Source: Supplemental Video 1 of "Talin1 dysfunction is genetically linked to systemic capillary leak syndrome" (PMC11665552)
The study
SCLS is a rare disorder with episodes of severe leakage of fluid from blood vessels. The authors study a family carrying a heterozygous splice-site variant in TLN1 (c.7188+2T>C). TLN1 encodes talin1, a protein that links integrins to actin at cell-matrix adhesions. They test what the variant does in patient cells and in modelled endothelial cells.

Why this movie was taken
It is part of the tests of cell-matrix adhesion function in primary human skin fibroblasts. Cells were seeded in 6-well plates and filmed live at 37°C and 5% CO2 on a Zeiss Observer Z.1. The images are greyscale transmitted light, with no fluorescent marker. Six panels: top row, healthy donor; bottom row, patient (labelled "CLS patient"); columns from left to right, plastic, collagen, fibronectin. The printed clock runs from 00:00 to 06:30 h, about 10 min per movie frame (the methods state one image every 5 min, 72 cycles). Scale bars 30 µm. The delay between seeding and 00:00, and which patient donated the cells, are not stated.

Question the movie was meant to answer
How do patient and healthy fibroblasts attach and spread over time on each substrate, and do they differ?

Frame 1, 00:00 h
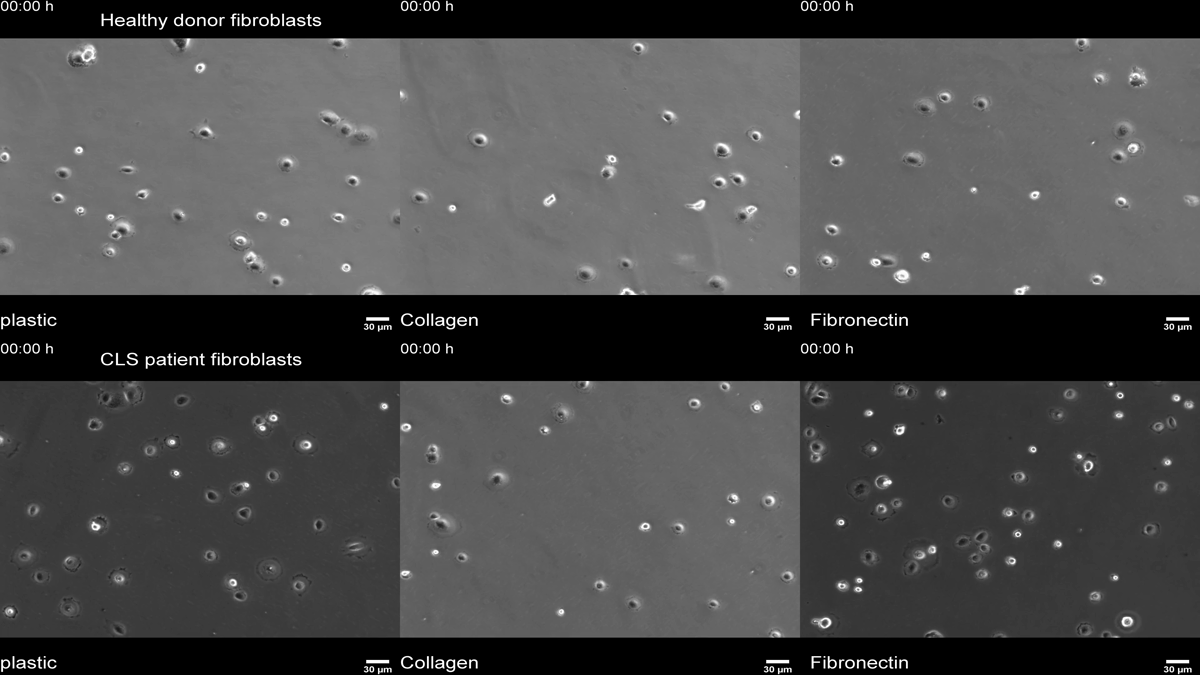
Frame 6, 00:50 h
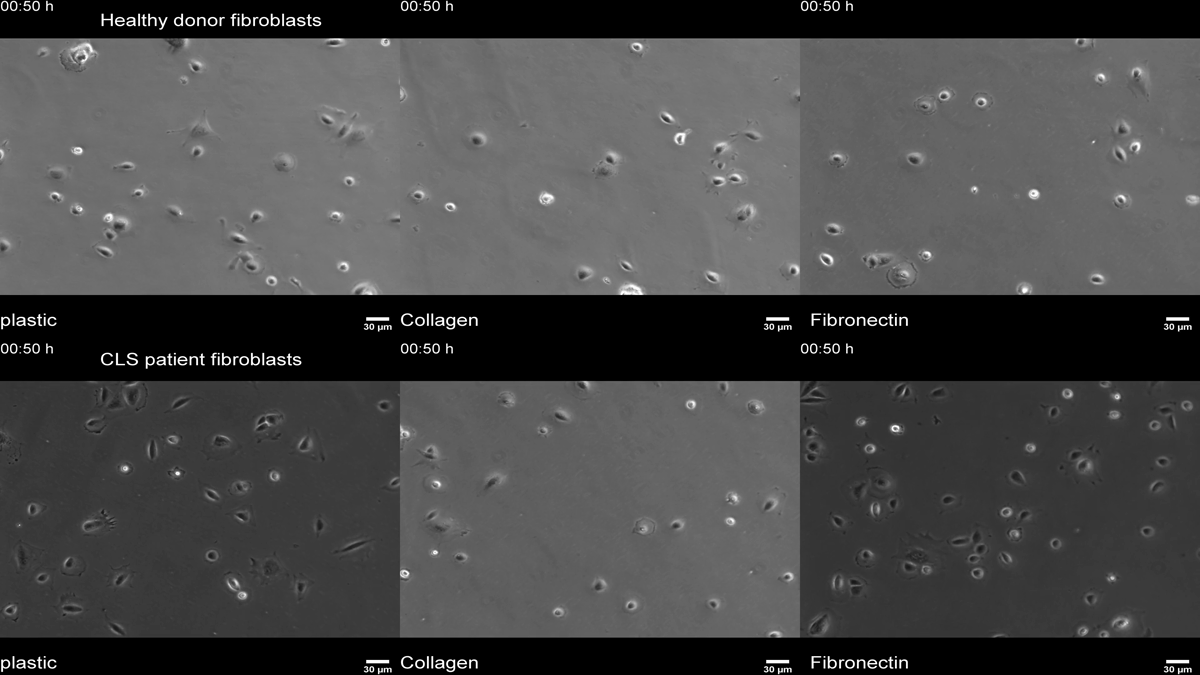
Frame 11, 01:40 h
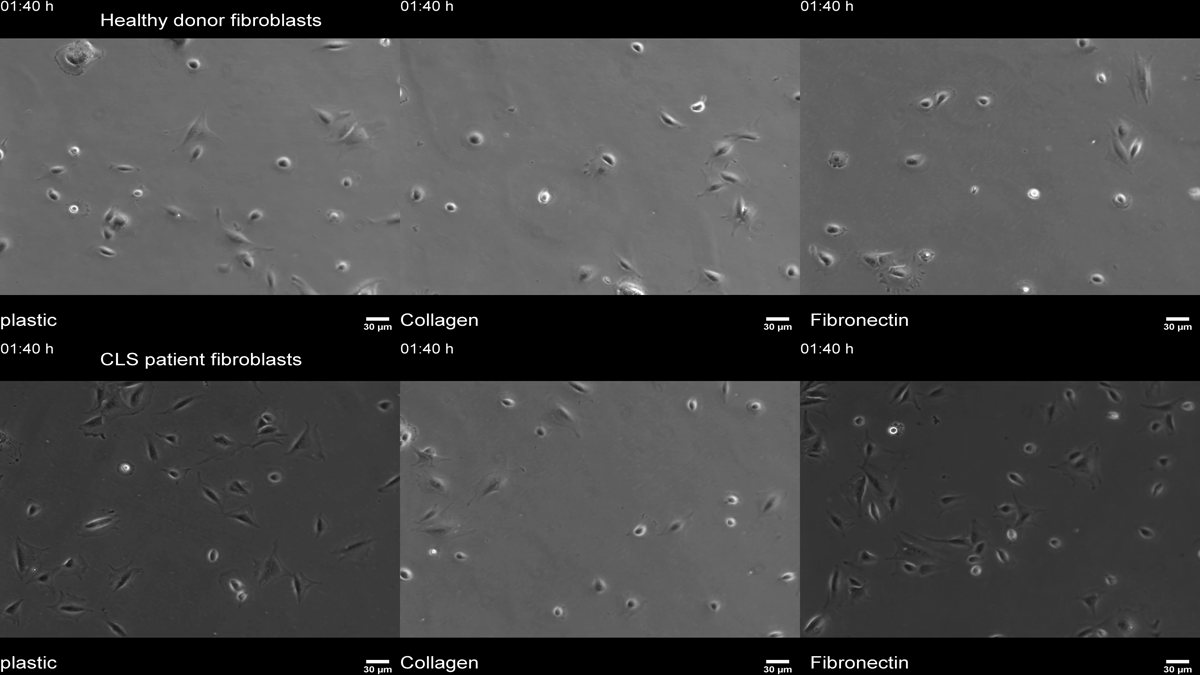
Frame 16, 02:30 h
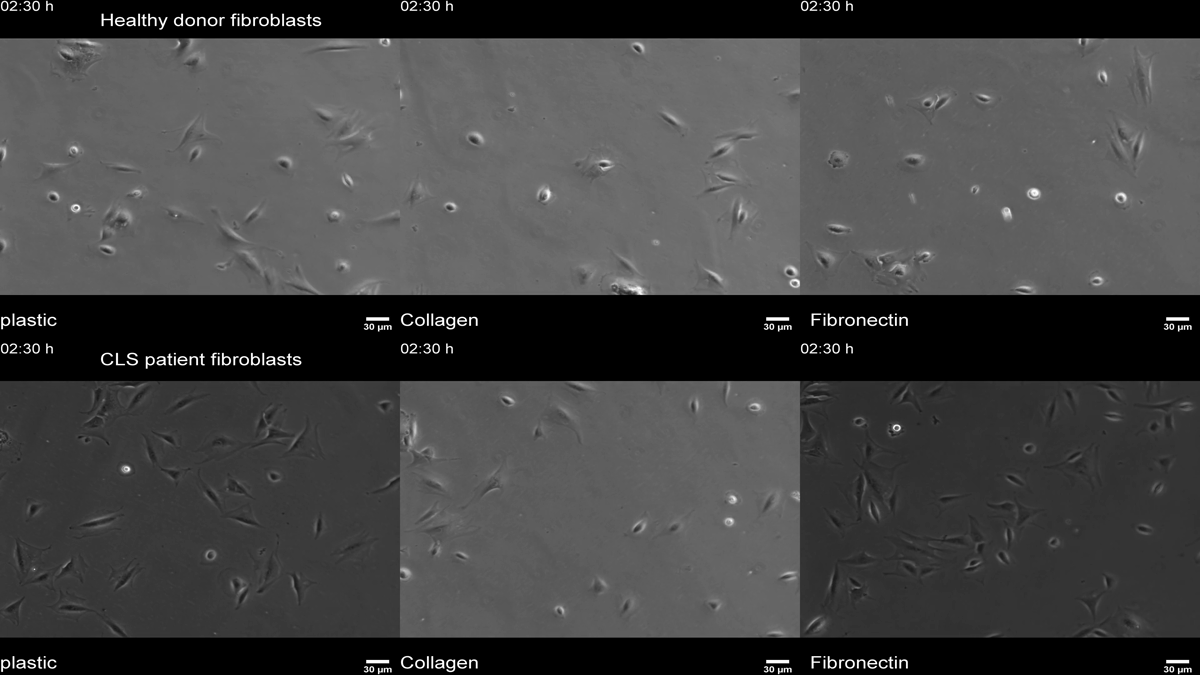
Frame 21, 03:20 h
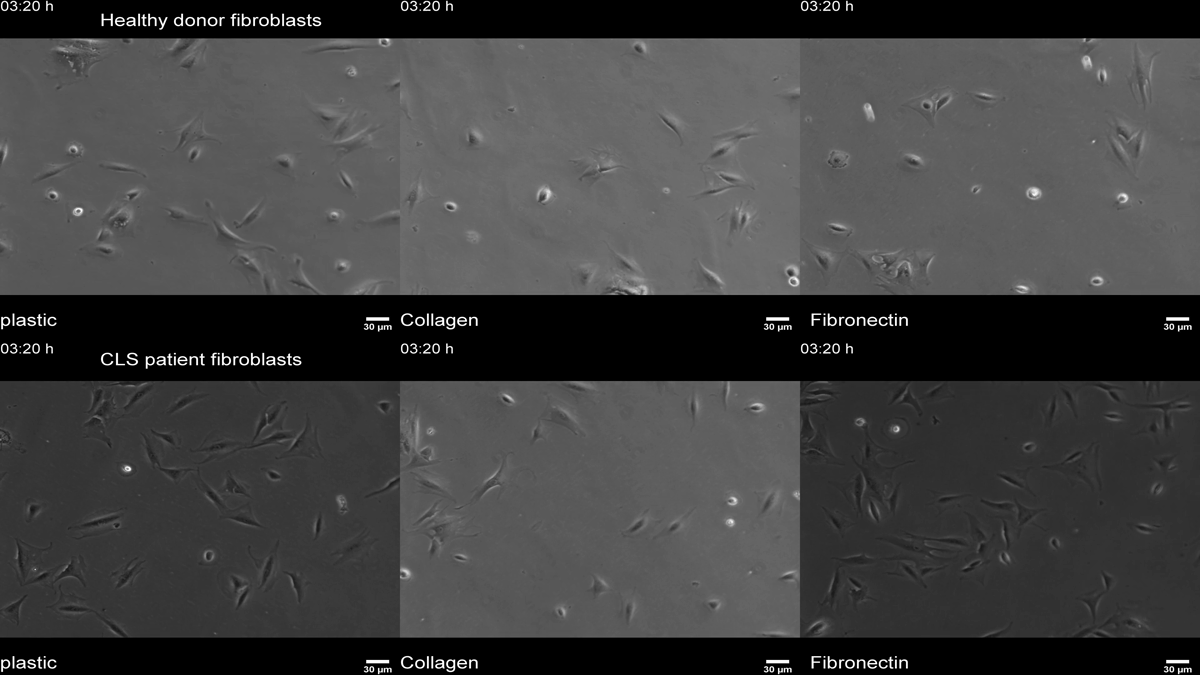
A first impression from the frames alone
A drifting round cell stops beside an already spread cell and flattens within about 20-30 minutes, while another drifter passes and leaves. In the close-ups a bright round cell seems to shift diagonally from frame 1 to frame 4, by roughly one to two scale bars per 10 minutes. It stops next to the spiky cell by 00:30, is still round at 00:40, and is darker and tapered by about 00:50-01:00. It stays in that place for the rest of the movie. A second round cell moves in nearly the same direction in frames 3-5 further from the spiky cell and leaves. The notes describe drifters only as unanchored cells from 02:30 onward. This case suggests that some drifters are competent and can be caught. It also gives a spreading time counted from a visible landing, which avoids the unknown seeding delay. Inference: a spread neighbour, its retraction fibres or its secreted matrix may help capture. Chance landing is possible, and identity across 10-minute gaps is not certain.

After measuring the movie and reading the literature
A drifting fibroblast lands and partly flattens
One skin cell carried by a slow current stops about 14 micrometres from an attached cell and begins to flatten within 20-30 minutes, but in this panel only 1 of about 7 close passes by three drifting objects ended in a stop, so one landing gives no evidence that the neighbour caught it.

The test that matters for neighbour capture, many landings compared with chance, cannot be done here: one drifter is followed to a landing. The measurements that could be made give capture no support.

Freshly seeded fibroblasts that have not yet gripped the dish can be moved by slow flow. In the healthy-donor plastic panel a small bright ring moves up and left from 00:00 to 00:30 and then stays put. Its fastest step, 79 um in 10 minutes, matches two co-drifting objects in speed and direction, so it was carried rather than crawling. The landing site was empty before. Between 00:40 and 00:50 its halo halves and its centre darkens while the background barely changes. Thus the first reader's observation holds, with one correction: the cell only partly spreads. Its footprint doubles, then stalls for hours.

Did the neighbour catch it? It stopped 10 px (about 14 um) from the neighbour's edge, but about a quarter of the open surface is that close to some cell, at four detection thresholds. Along interpolated paths, the three drifters made about seven passes that close; one ended in a stop. The cell itself had lain almost against another cell and moved on, and a third drifter passed the same spiky cell and left. That drifter was less crisp and perhaps higher in the fluid, so it is an imperfect control.

Timing is mixed. The landing beside the spiky cell darkened in 20-30 minutes; a corner arrival away from cells stayed round for about three hours, until an elongating cell's tip reached it. This contrast favours the neighbour idea. But in patient fibronectin a displaced cell beside spread cells and one on open surface both took about 50-60 minutes. Four events, two donors and two coatings allow no comparison, and nothing here bears on the talin variant.

The paper reports unaltered adhesion and spreading from selected stills and does not discuss landings. Supplemental Figure 6 includes this cell at time zero, and its crop ends just short of the landing site.

The biology is familiar. A fast phase of 5-20 minutes with a 2-4 fold area gain, timed cell by cell, is published (PMC6310885), as is redistribution of unattached cells by flow (PMC6237340). Arrest, halo loss and passive transport are seen; convection, adhesion to the plastic and any neighbour effect are inferred. Most likely this is late settling followed by ordinary partial spreading, at a place set by chance. The modest lesson is that one drifting cell was still able to attach, and that disappearance from a cropped field is not failure to attach.

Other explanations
1. Capture by the neighbour (arms, retraction fibres, secreted matrix): about 10%. For: stops 10 px from its edge below its arms, flattens quickly. Against: visible gap at landing; of 2 drifters that came that close to this same cell, 1 stopped and 1 left; 1 of 7 close passes in all (interpolated between 10-min frames, so actual passes may differ); chance nearness 1 in 4. A mobile hook-shaped cell in healthy/collagen touches or nearly touches a spread cell in frames 8-10 and is away by frame 12.
2. Identity swap: about 5% for frames 2-4, somewhat more for frames 1-2. Against: matched velocity and size, no spare candidate. The landing does not depend on it: the spot was empty before frame 4.
3. Optical change only: under 3%. Against: halo halves while background changes by about 2-3%; other round cells in the panel stay bright for about 5 h; the cell elongates.
4. Settling straight down from above: under 5%; already a crisp ring in frames 1-3.

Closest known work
NEAREST, opened: PMC6310885, phase-contrast spreading of Vero, 3T3, MEF and cancer cells at 1-min intervals. Fast phase 5-20 min, slow 30-120 min, area up 2-4 times in the first 10 min; Vero protrusion 7.2 min after attachment; each cell timed from its last image before protrusion. Same: per-cell timing avoiding seeding delay, similar time and area gain. Differs: other cells, no drifters or neighbours examined in the passages read.
Opened: PMC6237340, fluid flow, convection and vessel movement redistribute cells after seeding. Differs: population uniformity, not a single landing.
Abstract only: PMC10431708, cancer cells adhere to tracks deposited by fibroblasts; PMC2581916, phases of fibroblast spreading.
Left as new: only the individual example. No direct match for capture of unattached fibroblasts by spread ones in checks, but these search titles and abstracts only.

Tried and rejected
Landing scan in six panels: finds the known landing. Patient plastic and fibronectin first had undefined thresholds and were rerun: 0 on plastic, 2 at frame 2 on fibronectin. Both followed up: (931,575) sits over a spread cell in frame 1 and beside it in frame 2, identity across that gap unproven; (863,425) shifts about 10 px on open surface and then stays. Remaining hits elsewhere: the hook-shaped cell and objects at panel edges. The scan needs bare surface beforehand, so it misses landings on or touching cells and is blind to a perfect capture.
Resident bright cells of the panel, drifter excluded (n=10): first dark centre 30, 30, 30, 30, 50, 80, 290, 310, 330, 370 min after clock zero. Landing times unknown and moving neighbours can trip the detector, so this is not a control for landing-to-flattening time; it shows only wide spread.
Threshold check of the nearness test at 4 settings: landing 9-11 px from the edge, 24.6-26.0% of free area as close. On the cell's own path the fraction is 36%.
Donor and coating comparison: rejected, 4 events.

